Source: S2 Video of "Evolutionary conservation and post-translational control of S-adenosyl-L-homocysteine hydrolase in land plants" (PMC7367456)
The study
The authors study SAHH, an enzyme that removes a by-product of methylation reactions. Among other experiments, they image leaves of Arabidopsis thaliana plants stably expressing EGFP-SAHH1 from the native SAHH1 promoter, to see where the protein is in the cell.

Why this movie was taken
It is the control for the EGFP-SAHH1 movie. It shows a wild-type A. thaliana plant with no EGFP, imaged on a confocal microscope (Zeiss LSM780) with the settings used for GFP. In the paper's imaging, the EGFP channel is excited at 488 nm and detected at 493-598 nm; chlorophyll is excited at 633 nm and detected at 647-721 nm. Red is chlorophyll autofluorescence from chloroplasts. The grey background looks like a transmitted-light image, but the caption does not say so. Single panel, 20 frames, no printed clock or scale bar; frame interval and scale are not given.

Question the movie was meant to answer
What, if anything, is detected in a leaf without EGFP when it is imaged with the GFP settings?

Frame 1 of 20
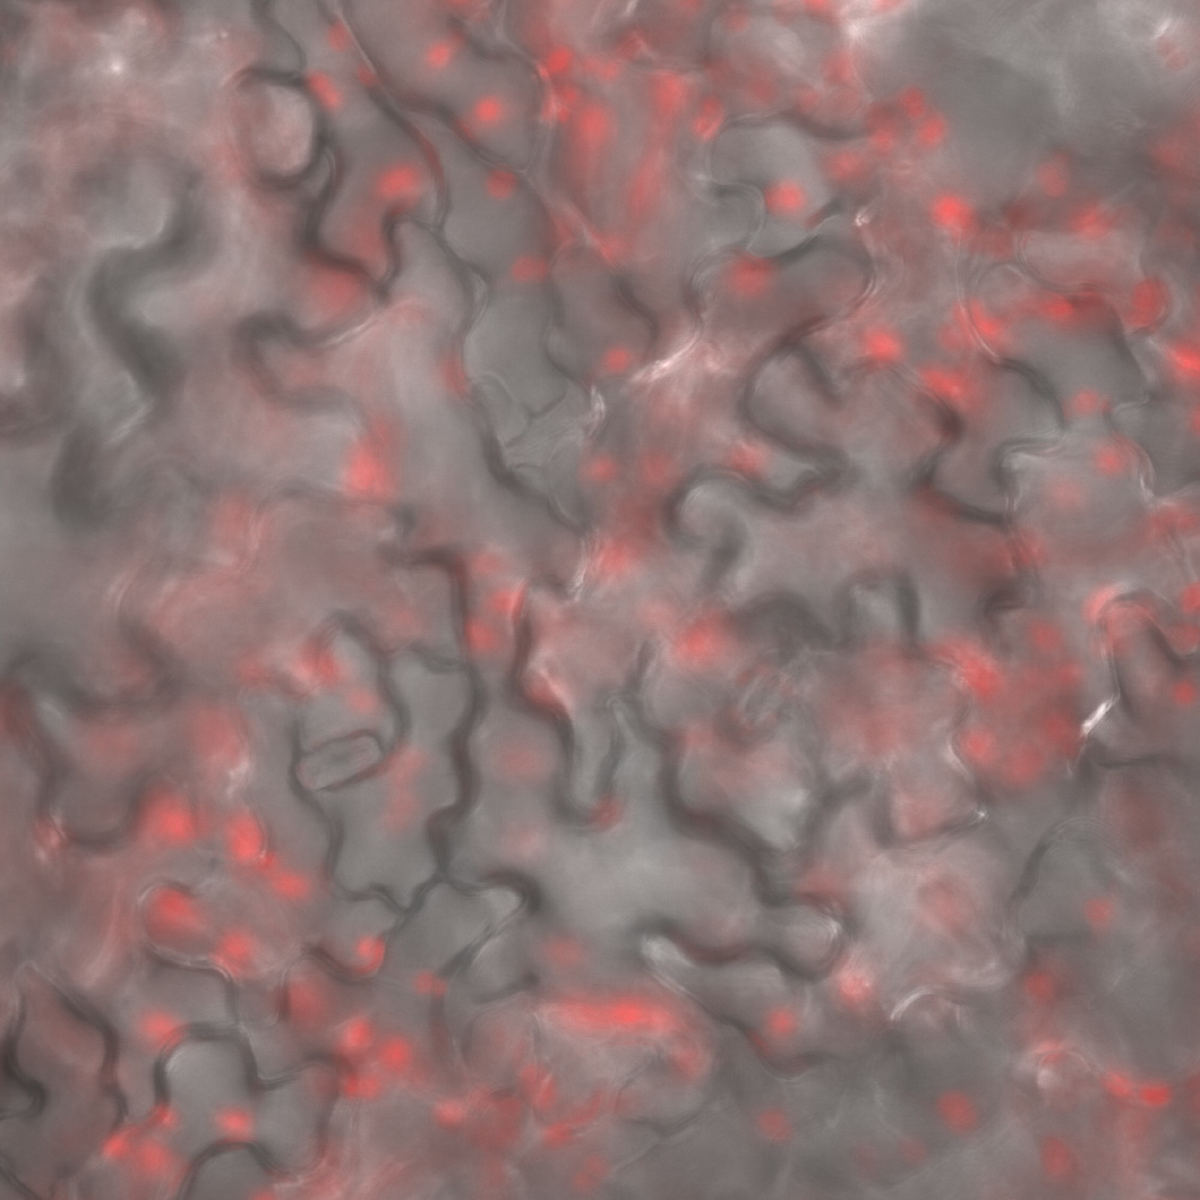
The leaf epidermis seen here is a sheet of pavement cells whose lobed walls interlock like puzzle pieces, lying over photosynthetic mesophyll. In a mature pavement cell, a large vacuole usually presses the cytoplasm, nucleus and a few small chloroplasts into a thin layer along the wall, and actin-myosin transport keeps that layer streaming. SAHH works in these cells by splitting S-adenosyl-homocysteine, the by-product of methylation, into adenosine and homocysteine; without it, the by-product would build up and inhibit methyltransferases.

This wild-type plant makes its own SAHH, but the enzyme carries no EGFP and should be invisible. The movie therefore asks whether the leaf's own fluorescence, for example from wall phenolics, flavins or chlorophyll leaking into the GFP window, could be mistaken for EGFP-SAHH1.

At the start, the chloroplasts supply the only fluorescence I can distinguish. Compact chlorophyll spots lie among and within the lobed cells, while the hazier patches are probably mesophyll chloroplasts below the focal plane. The pavement cells show no GFP-channel signal outlining their cytoplasm, nuclei or walls; the walls appear only through grey, probably transmitted-light, contrast. Their continuous outlines suggest largely intact tissue, but one frame cannot show whether the cytoplasm is streaming.

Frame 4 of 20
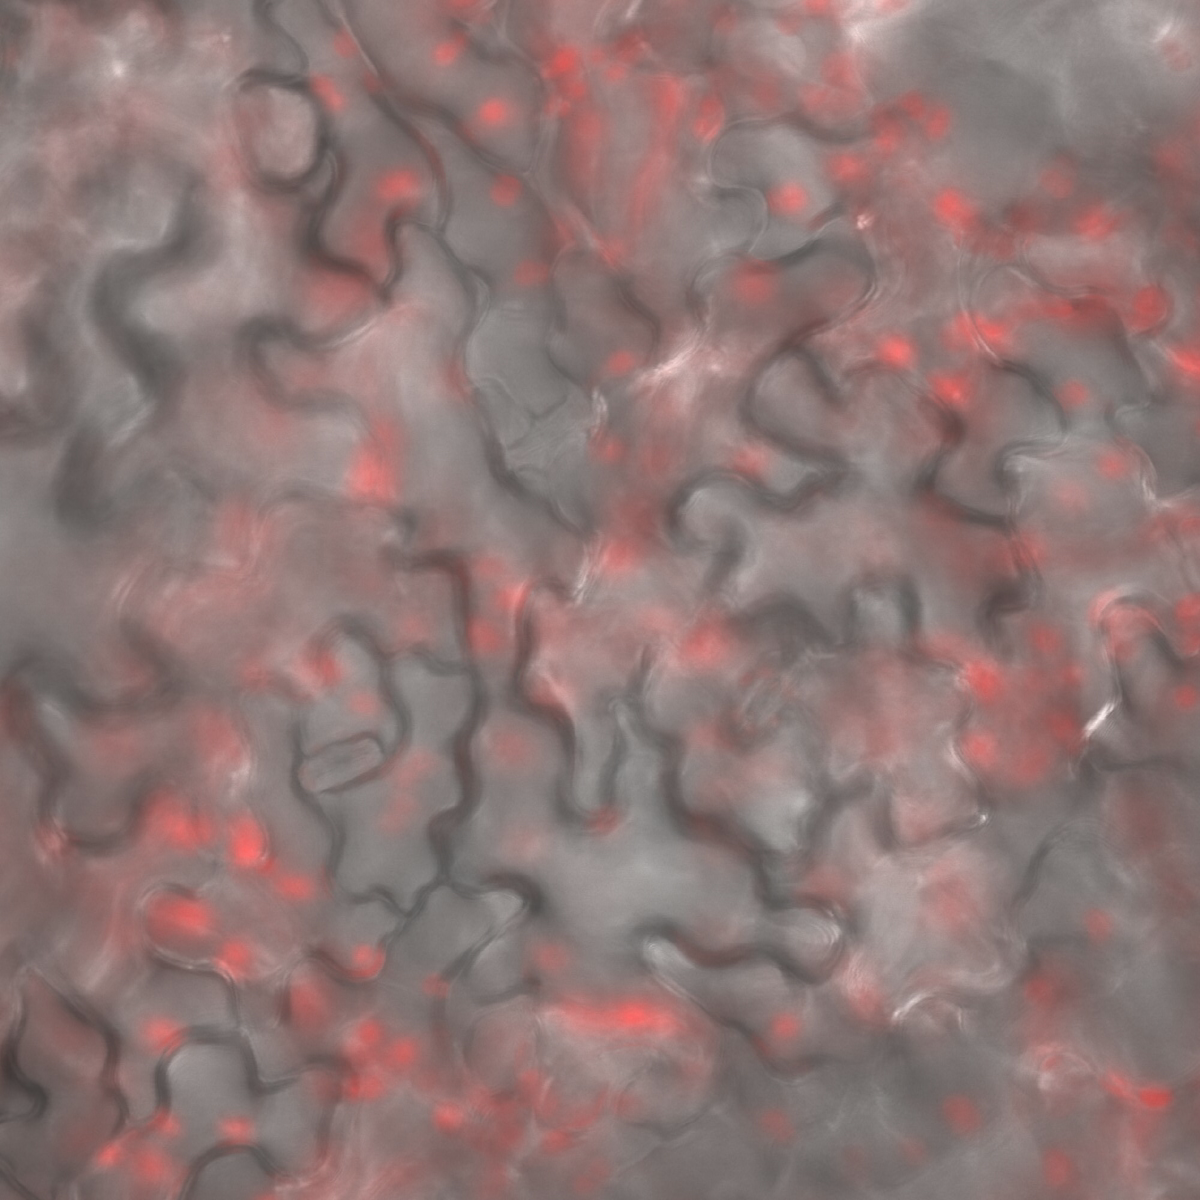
A few chloroplasts are shifting independently, which suggests that the pavement cells' cytoplasm is alive and moving. In the right-hand group of lobed cells, one chloroplast edges along toward a wall while another, in a nearby lobe, moves the opposite way; the walls around them hold their shape and place. Many other chlorophyll spots share a smaller, common displacement, so slight drift or refocusing of the leaf probably explains those. Opposing movements are harder to attribute to drift and fit chloroplasts carried along actin by myosin-driven streaming or anchored and nudged by their own actin filaments. No blue-light avoidance response is evident, because the chloroplasts show no coordinated move toward the side walls. The unknown frame interval rules out estimating a speed.

Still no GFP-window signal traces the cytoplasm, nuclei or walls, so the repeated imaging has revealed no visible background resembling EGFP-SAHH1. Chlorophyll remains the only distinct fluorescence.

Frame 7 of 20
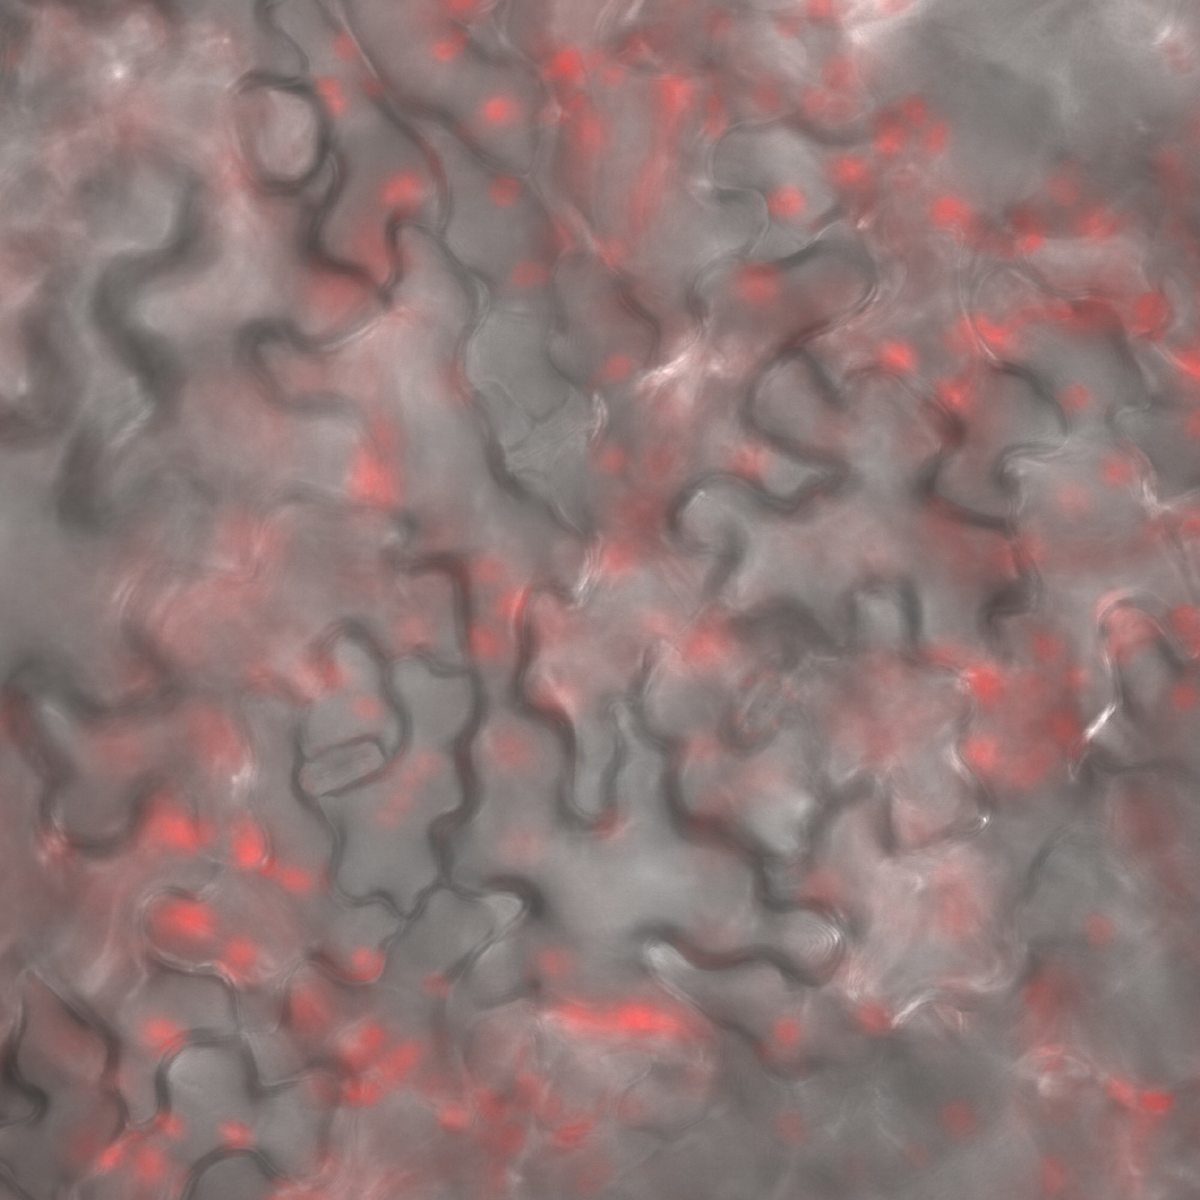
The chloroplasts keep making small, independent shifts at about the same pace as before, while the pavement-cell walls hold. A typical chloroplast moves less than a tenth of its own diameter over the interval, so most look stationary at a glance. Such short excursions fit organelles held at the cell cortex rather than carried in bulk flow. In Arabidopsis, CHUP1 and KAC proteins maintain the short actin filaments that attach chloroplasts to the plasma membrane (PMC4911103), and similar tethering with some slack is probable here.

Two chloroplasts come up against a quiet background: one near the upper right margin roughly doubles in brightness, and one beside a lobed wall in the lower part of the tissue gains more gradually. Each could have slid, turned or risen toward the focal plane. With no sustained travel, streaming stays a tentative explanation.

Chlorophyll fluorescence slips by about 5% over the field, probably through bleaching, quenching or slow refocusing. No GFP-window signal has emerged in cytoplasm, nuclei or walls, so the control still shows no visible background that could pass for EGFP-SAHH1.

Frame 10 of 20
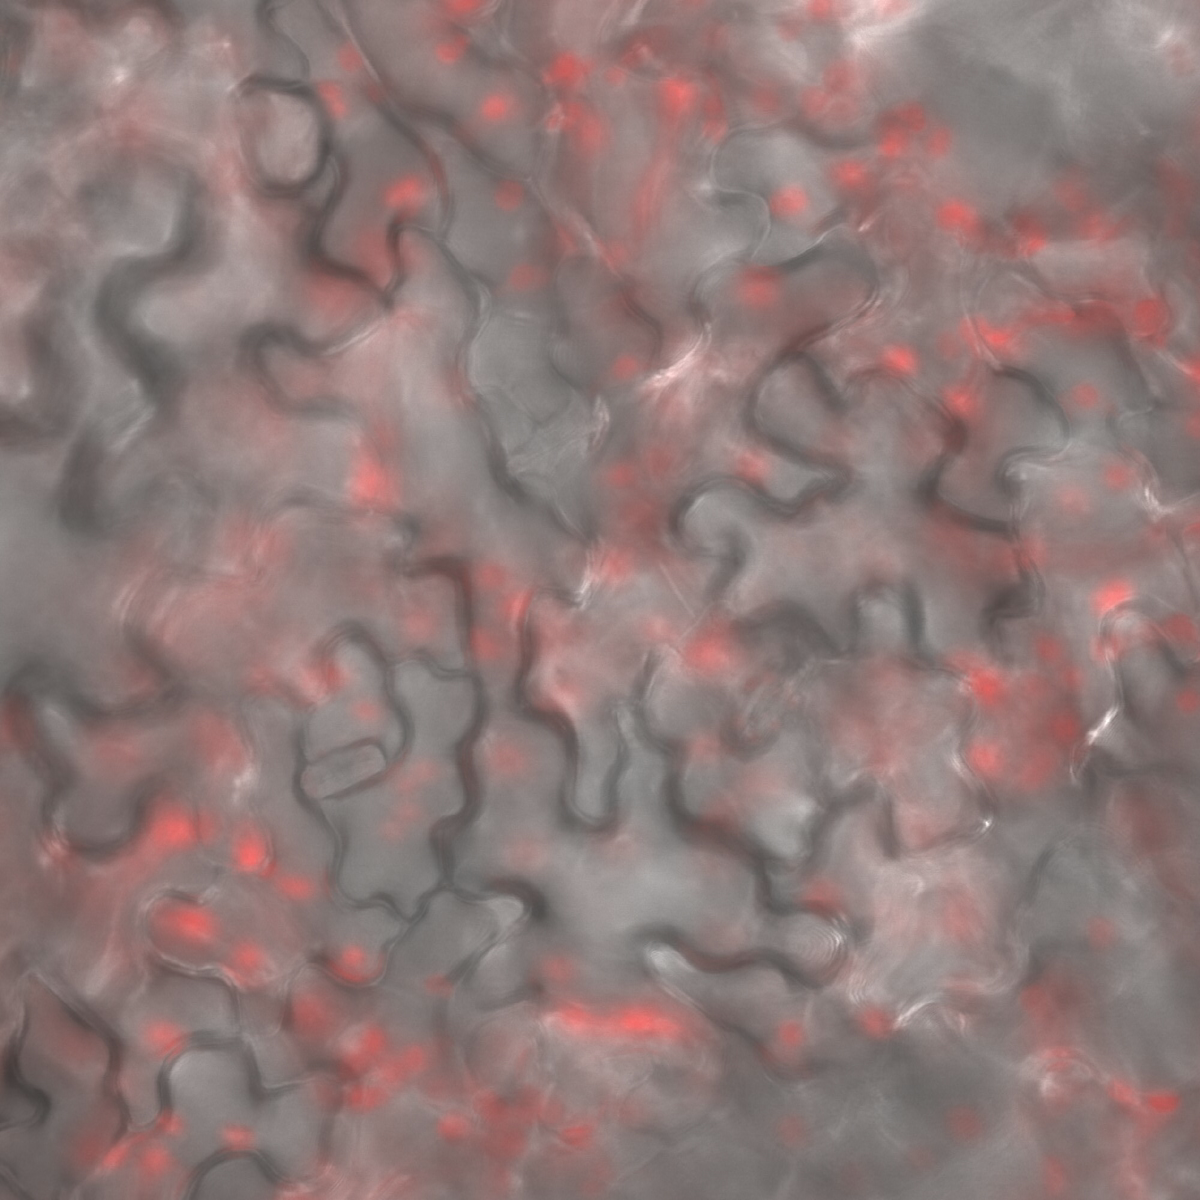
One chloroplast now changes quickly and independently of its neighbours, strengthening the case for a mobile cytoplasm. At the rounded lobe near the right-hand margin, chlorophyll at first forms a hazy cap over the lobe tip and shoulder. Between two successive frames it is replaced by a compact spot on the shoulder, with a peak more than half again as bright, which is still there at the end of the interval. Nearby chloroplasts do not sharpen with it, so refocusing of the whole leaf is unlikely. The chloroplast probably slid along the cortex or rose or turned into the focal plane, pushed by streaming or its own actin filaments; a single optical plane cannot separate these, or show which side of the wall it occupies.

A second chloroplast, in a small lobe at lower left, slides about a quarter of its diameter along the curved wall, keeping its round shape and sharpness. That is easier to read as true lateral movement.

The two chloroplasts are far apart and the others shift only slightly in assorted directions, so movement is local rather than a coordinated light response. The cytoplasm, nuclei and walls still show no distinct GFP-window signal.

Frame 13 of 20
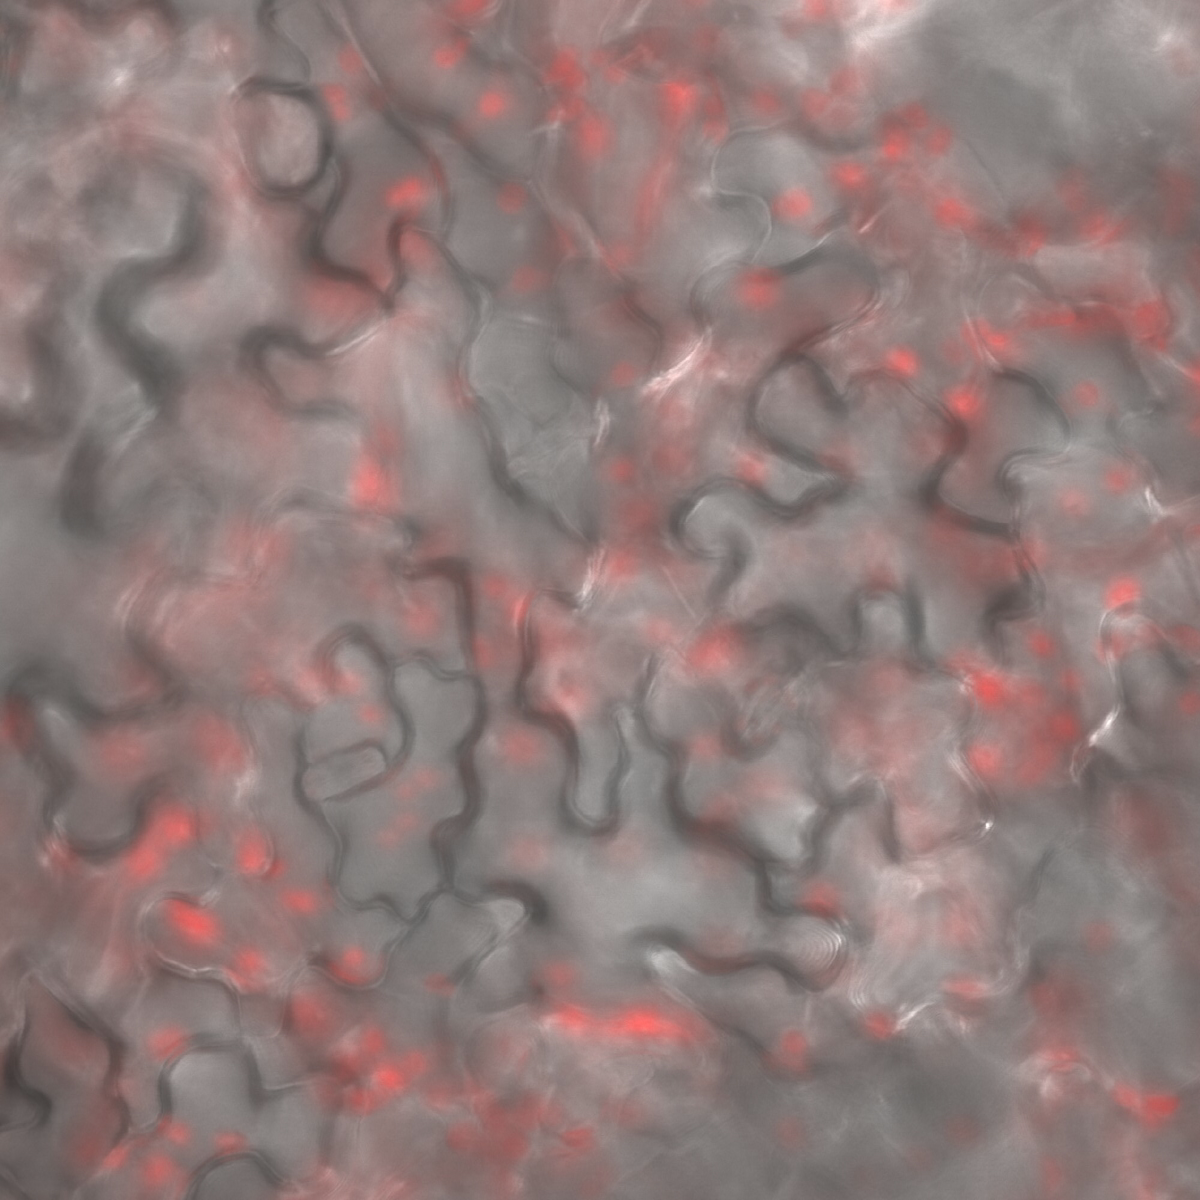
At the rounded lobe near the right-hand margin, the bright chloroplast moves on from the shoulder to the tip within a single frame step, changing from elongated to round, and then stays at the tip, dimming slightly. A short slide followed by a pause suits a chloroplast nudged along the cortex and held there again better than one carried in continuous flow, although turning relative to the focal plane could also explain the rounding.

Elsewhere most chloroplasts make only short adjustments in different directions, against walls that hold their outlines. Within the clustered chloroplasts below the lobed cells at lower left, one spot brightens abruptly in the last step. This could be an organelle entering focus, so I would not call it a physiological response yet.

Chlorophyll fluorescence has by now fallen by something over a tenth since the start. The steadiness of the loss suggests bleaching or quenching under the laser, though slow refocusing could contribute. The cytoplasm, nuclei and walls still show no distinct GFP-window signal, so the control continues to offer no visible background that could mimic EGFP-SAHH1.

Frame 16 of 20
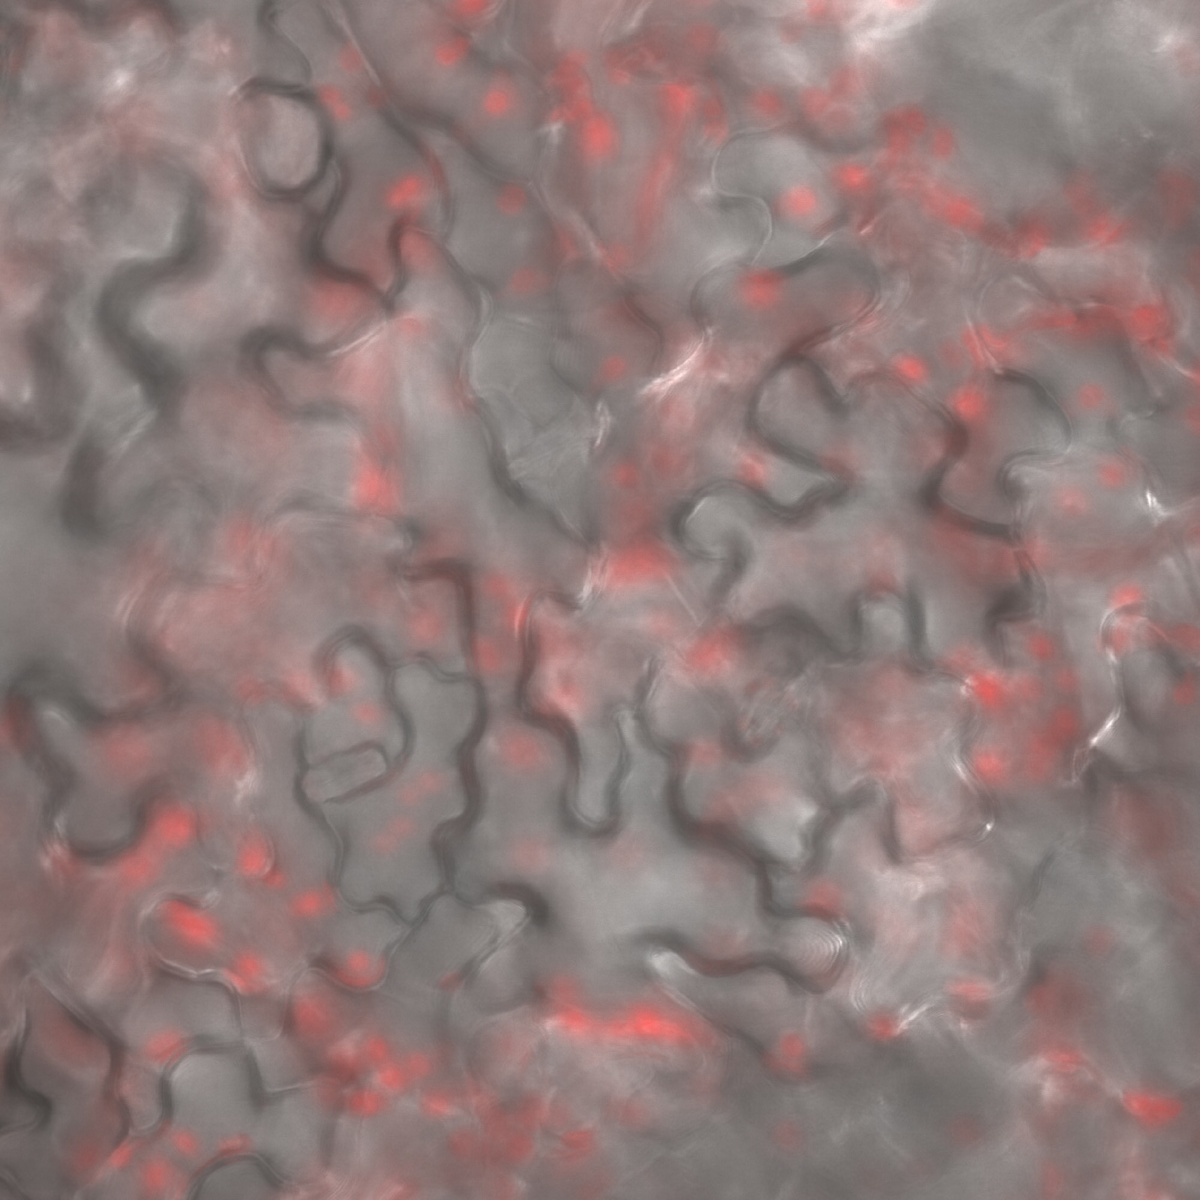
The leaf's chloroplasts continue to make local, uncoordinated adjustments while the pavement-cell walls hold their shape. The clearest change is near the centre of the tissue, beside a bright wall junction. There a compact chlorophyll patch broadens into a stronger band within one frame step, as if a second chloroplast had arrived beside the first, and the band has already begun to fade by the end of the interval. One or more chloroplasts probably moved or turned closer to the focal plane; the blurred band cannot show whether they belong to the epidermis or the mesophyll below.

At the rounded lobe near the right-hand margin, the chloroplast keeps its place at the tip and its compact shape but loses about a fifth of its brightness, more than chlorophyll across the field. It is probably leaving the focal plane, so holding position along the wall need not mean it is fixed in depth. The lower-left spot's brightening also fades, favouring a focus or orientation change.

Elsewhere, small shifts in differing directions against stationary walls support actin-based nudging or weak streaming over whole-leaf drift.

Cytoplasm, nuclei and walls still show no distinct GFP-window signal, so this new brightness belongs to chlorophyll and does not mimic EGFP-SAHH1.

